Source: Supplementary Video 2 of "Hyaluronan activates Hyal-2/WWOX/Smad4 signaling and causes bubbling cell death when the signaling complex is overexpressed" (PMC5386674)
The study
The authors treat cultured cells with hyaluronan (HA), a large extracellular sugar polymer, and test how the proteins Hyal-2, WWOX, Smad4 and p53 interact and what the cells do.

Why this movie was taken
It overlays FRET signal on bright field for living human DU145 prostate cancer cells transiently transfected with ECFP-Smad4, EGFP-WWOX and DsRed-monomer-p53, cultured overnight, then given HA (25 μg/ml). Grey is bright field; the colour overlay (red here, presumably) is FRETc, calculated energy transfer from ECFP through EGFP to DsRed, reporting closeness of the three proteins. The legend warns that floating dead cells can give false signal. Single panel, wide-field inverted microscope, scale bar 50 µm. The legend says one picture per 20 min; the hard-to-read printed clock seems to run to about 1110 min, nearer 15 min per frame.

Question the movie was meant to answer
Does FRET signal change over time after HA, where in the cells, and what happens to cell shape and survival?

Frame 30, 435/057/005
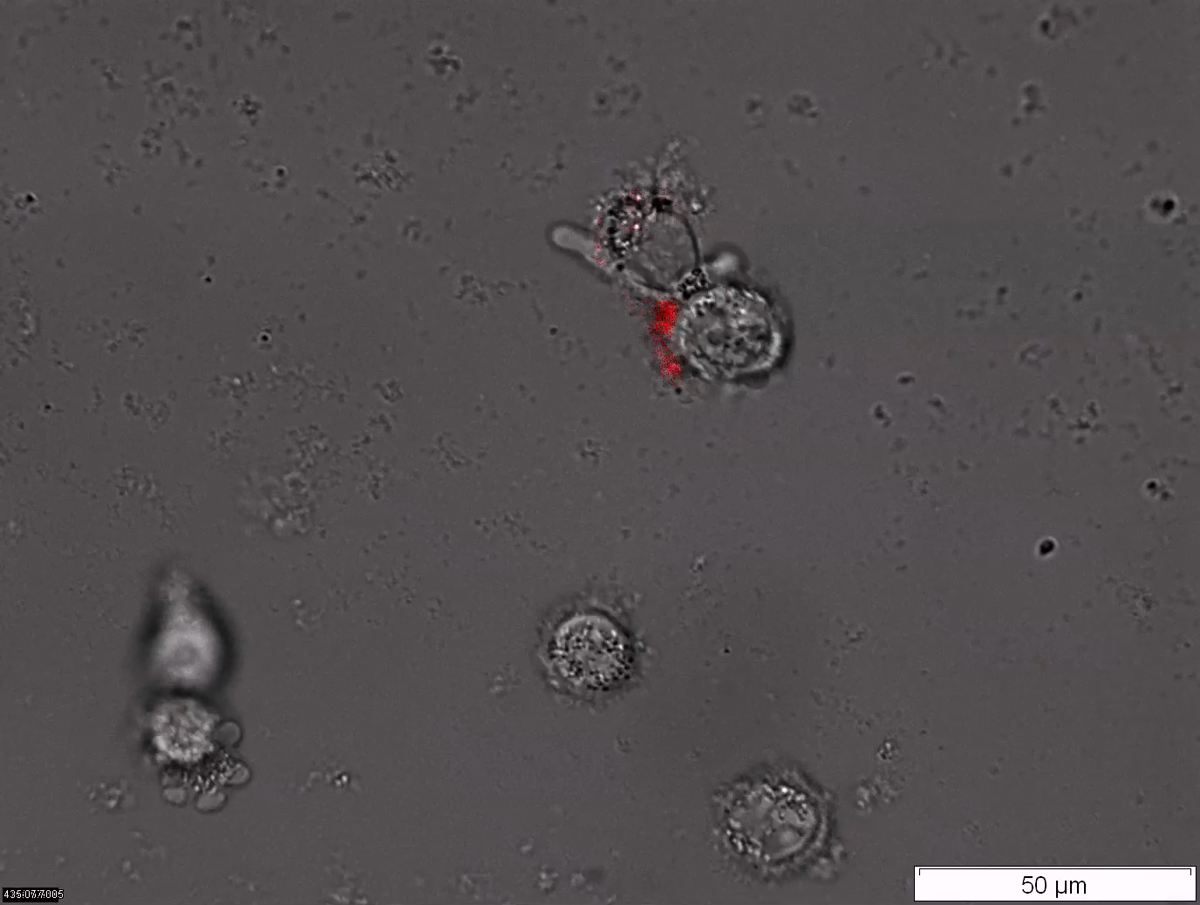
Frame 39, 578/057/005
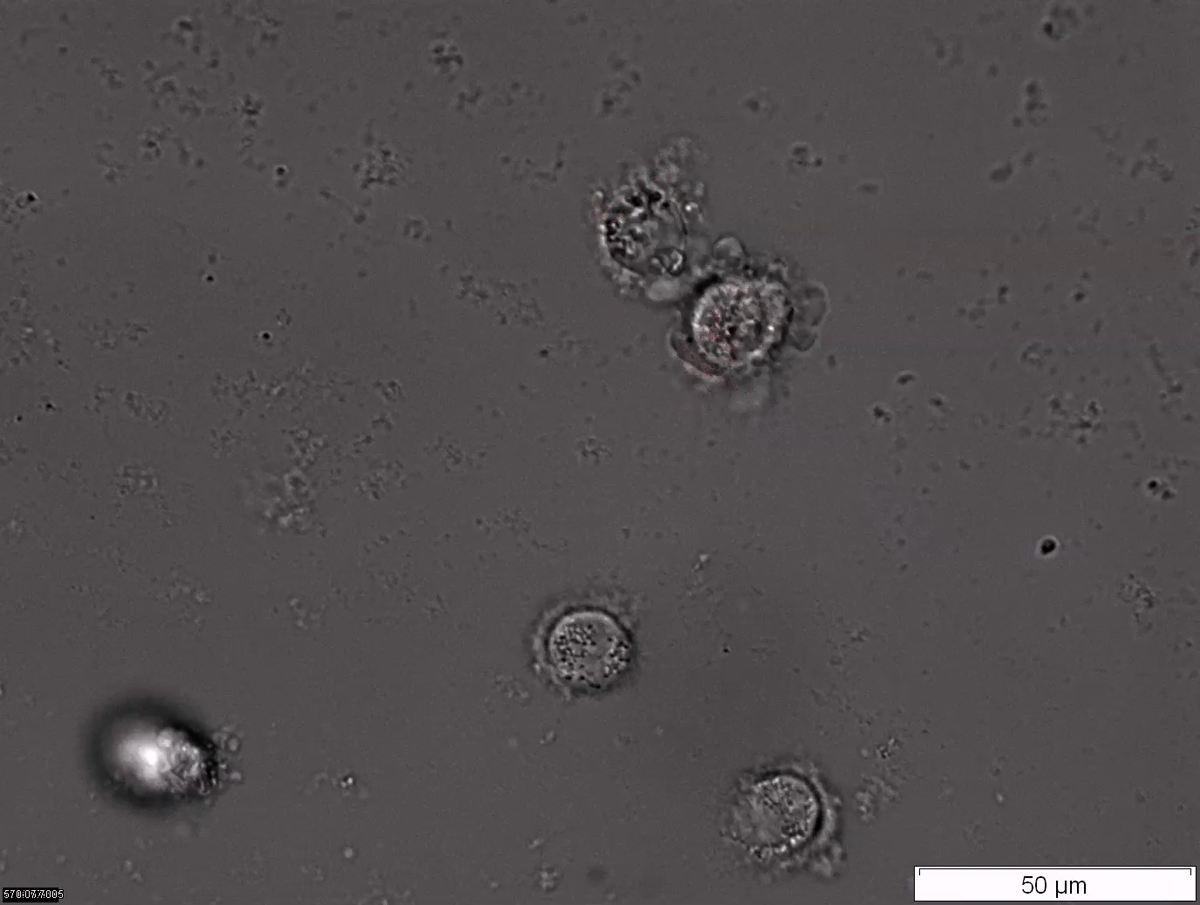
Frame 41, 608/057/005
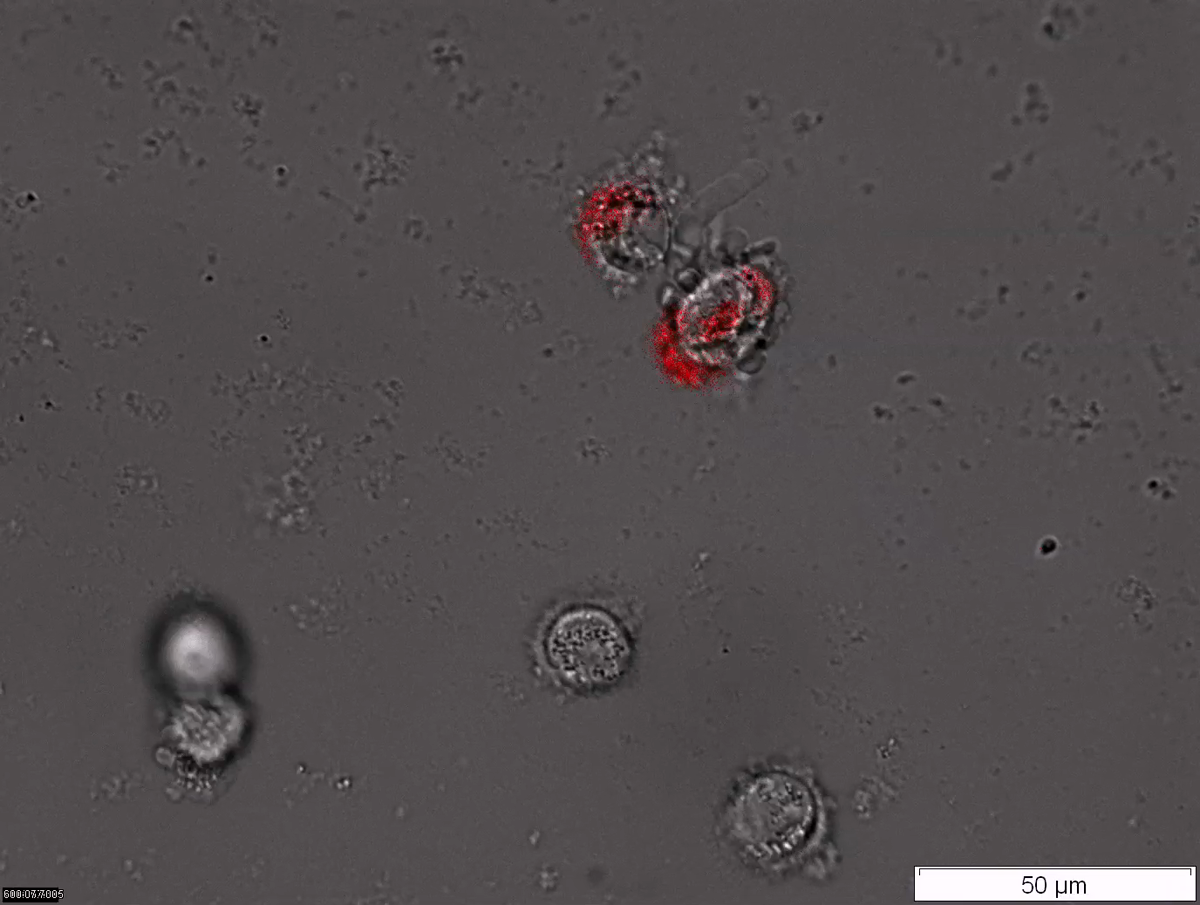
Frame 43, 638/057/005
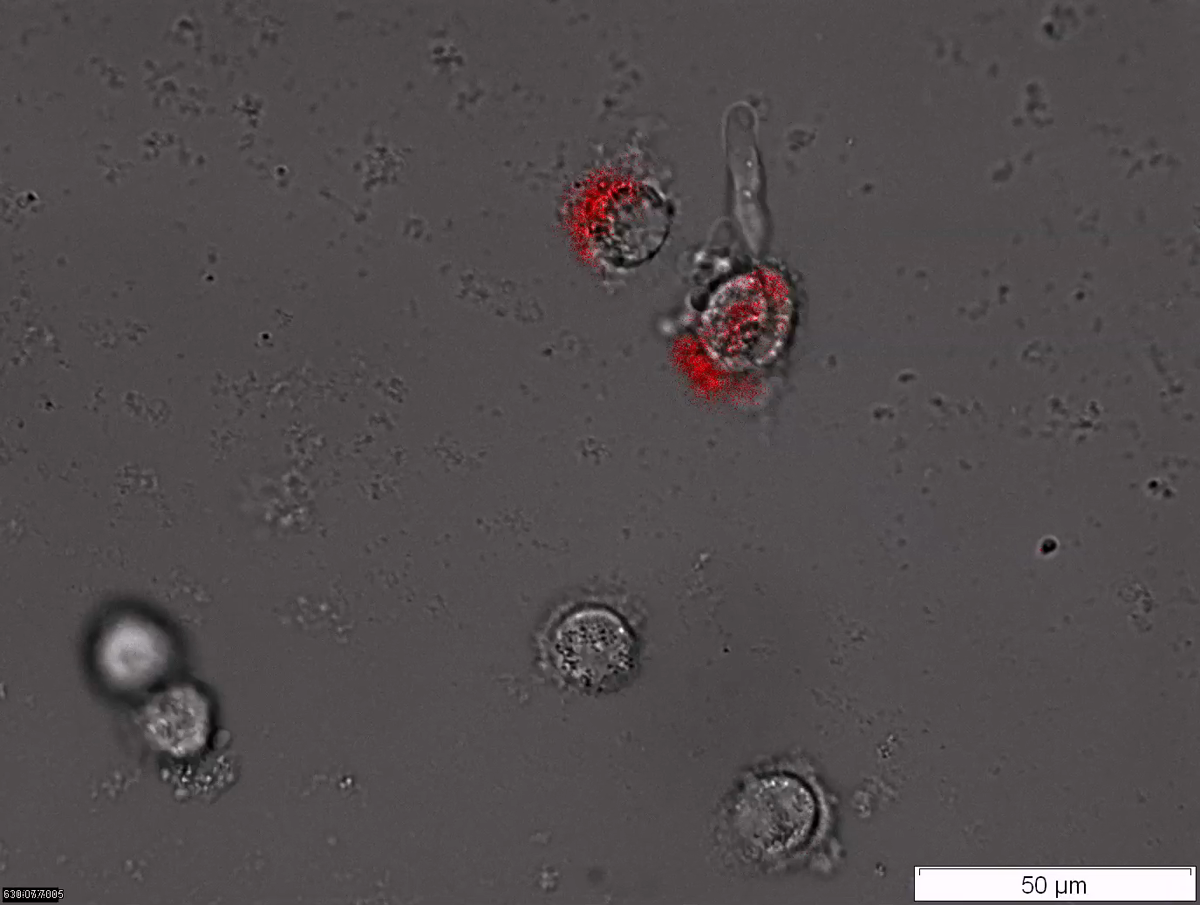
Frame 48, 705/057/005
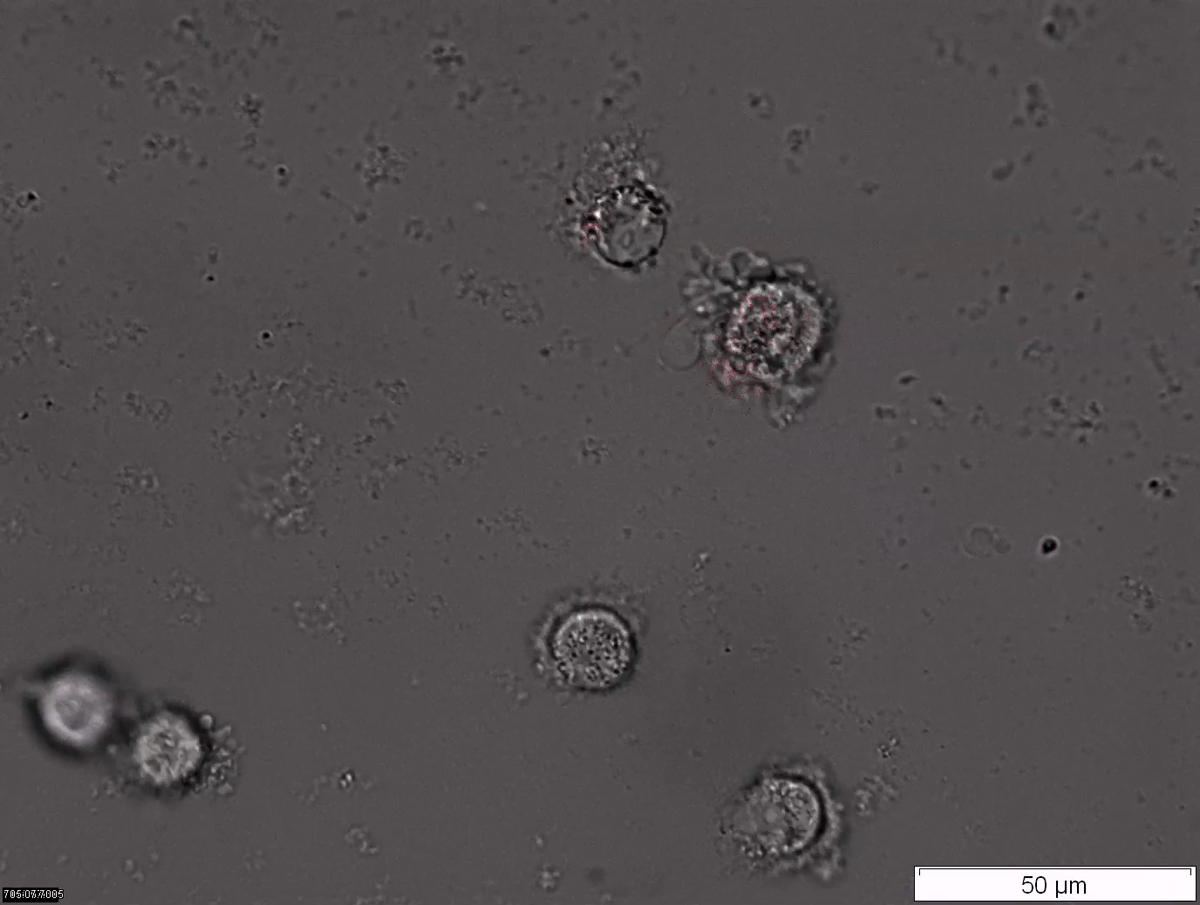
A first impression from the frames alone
FRETc stays on the same side while the smaller cell's granules and clear dome change ends. Frames: around frames 24-36 the dark granules crowd the end away from the larger cell, FRETc overlies them, and the clear dome faces the larger cell. In later frames (about 55-58 and 75) dark granules often lie on the opposite side, yet the FRETc crescent stays where it was, largely outside the smooth outline; overlay dropouts show sparse material there. Inference: late signal no longer follows the granules. It may belong to substrate-held cytoplasm, a retraction footprint or shed debris left as the cell rounded. If so, part of the strong late signal may not report complexes in a living cell body, which would weaken the reading of a second rise after hyaluronan. An arc inside the dome in frame 75 shows that some signal may still be cellular.

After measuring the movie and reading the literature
Late FRET glow sits beside one rounded cell
In one of the two glowing cells, the late energy-transfer signal lies mostly in a granular fringe beside the rounded cell body and no longer follows the dark granules inside it, and that one cell supplies nearly all of the second signal rise, although the signal is probably not a mark fixed to the dish.

What could not be tested comes first: there is no membrane marker, viability stain, confocal section, bleaching or raw colour channel, so cause, membrane continuity and true FRET remain open. The finding concerns 1 of 2 positive cells.

Up to about frame 39 the smaller cell's red signal overlies its crowded dark granules. From 41 to 46 the body rounds and the signal spreads into a crescent on the side away from the larger cell. To see under the overlay I used frames where Video 2's red drops out but Video 1, the same field, keeps its signal. FRETc inside the body outline falls from 65-87% to below half in 8 of 8 later frames, or 6 of 8 with a 10% larger outline. Granules clearly sit opposite the signal in 3 of 8 (66, 72, 74); in the other five they are near-central, sideways, or in frame 47 still on the signal side. The observation is confirmed, but the reversal is clear later than the reader said.

The reading as a dish-held remnant is weakened. The crescent moved about 9 µm while forming and was nearly still for frames 43-68. Its shift matches the body's in the last 3 of 6 intervals, including 15 against 14 px at 66-72, but not in the first 3. A fringe attached to the body, at least late, fits best; stuck debris with false signal is a serious rival, since an originally negative cell also gains a late rim arc. In Video 6, the 2 cells measured have 65-94% of red outside a smooth outline, though others have red over the body.

The practical consequence is stronger. From frames 5-28 to 40-75 the smaller cell's Video 1 signal grows 3.4- to 8.8-fold depending on the box; the larger cell's grows 1.1- to 1.2-fold, and its Video 2 red falls slightly. Figure 7A averages n = 2, and its dips match this movie, so its second rise comes mainly from one cell (identity inferred). The 2018 review reads that rise as a second phase of p53 recruitment.

Video 1 is also labelled DeltaF/F. In the larger cell's frame-1 footprint only 3-10% of pixels are bright, against 18-49% red in Video 2. This flatters signal wherever cells move, but does not create the crescent.

The passages read describe neither fringe nor divergence. This is chiefly a caution about two cells.

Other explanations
1. Dish-fixed retraction footprint (first reader): about 15%. For: centroid within about 10 px for frames 43-68 (about 6 h), and body-crescent shifts disagree in 3 early intervals. Against: about 9 µm movement while forming and a 15 px shift matching the body's 14 px at 66-72, which meets the reader's refutation test late on. A footprint later pulled off is not excluded.

2. Shed or dead material stuck to the cell, with false FRETc from autofluorescence or bleed-through: about 25%. For: sparse granular look, legend's warning on dead cells, an originally negative lower-right cell gaining a rim arc (V2 red 0 px at frame 24, 282 at 67, 469 at 75). Against: continuous development from granular cytoplasm. Not excluded.

3. Wholly an unregistered DeltaF/F display artefact: about 5%. For: Video 1 is clearly affected. Against: Video 2 red is not suppressed in the larger cell's footprint yet gives the same crescent.

4. Focus or parallax offset between channels: about 5%. Against: the larger cell's signal overlies its body in the same frames.

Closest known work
Nearest opened: PMC5864757 (2018 review by the same group; passages). It reuses these data and reads the rise at 7-20 h as 'phase II', p53 joining Smad4/WWOX. Left as new: that the rise comes mainly from one of two cells and lies mostly outside its rounded body.
PMC5386674 (source; passages and figure opened): same movie; averaged rise and a still, no localisation to a fringe.
PMC4480731 (passages opened): bubbling death in UV/cold-shocked COS7, with fluorescent protein leaking INTO the bubble; here signal stays mostly outside the smooth body.
PMC9941493 (search abstract only): uneven autofluorescence distorts pixel FRET; a general hazard.
PMC9786993 (search abstract only): migrasomes on retraction fibres of migrating cells; here the signal moves with the cell late on.

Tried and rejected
Phase correlation of dish particles was unreliable in some frames; replaced by band-passed correlation on two fields. Automatic Hough circles mis-fitted the body and are not used. Granules versus red within normal Video 2 frames rejected, because overlay darkens the bright field under it. Tracking the fringe's own texture failed. Video 6 frame 80 circle was off-centre and is not used. 'Dish-fixed' was weakened, not fully excluded. 'Wholly DeltaF/F artefact' rejected. Non-merged Videos 3, 5 and 9 gave no inside/outside test.

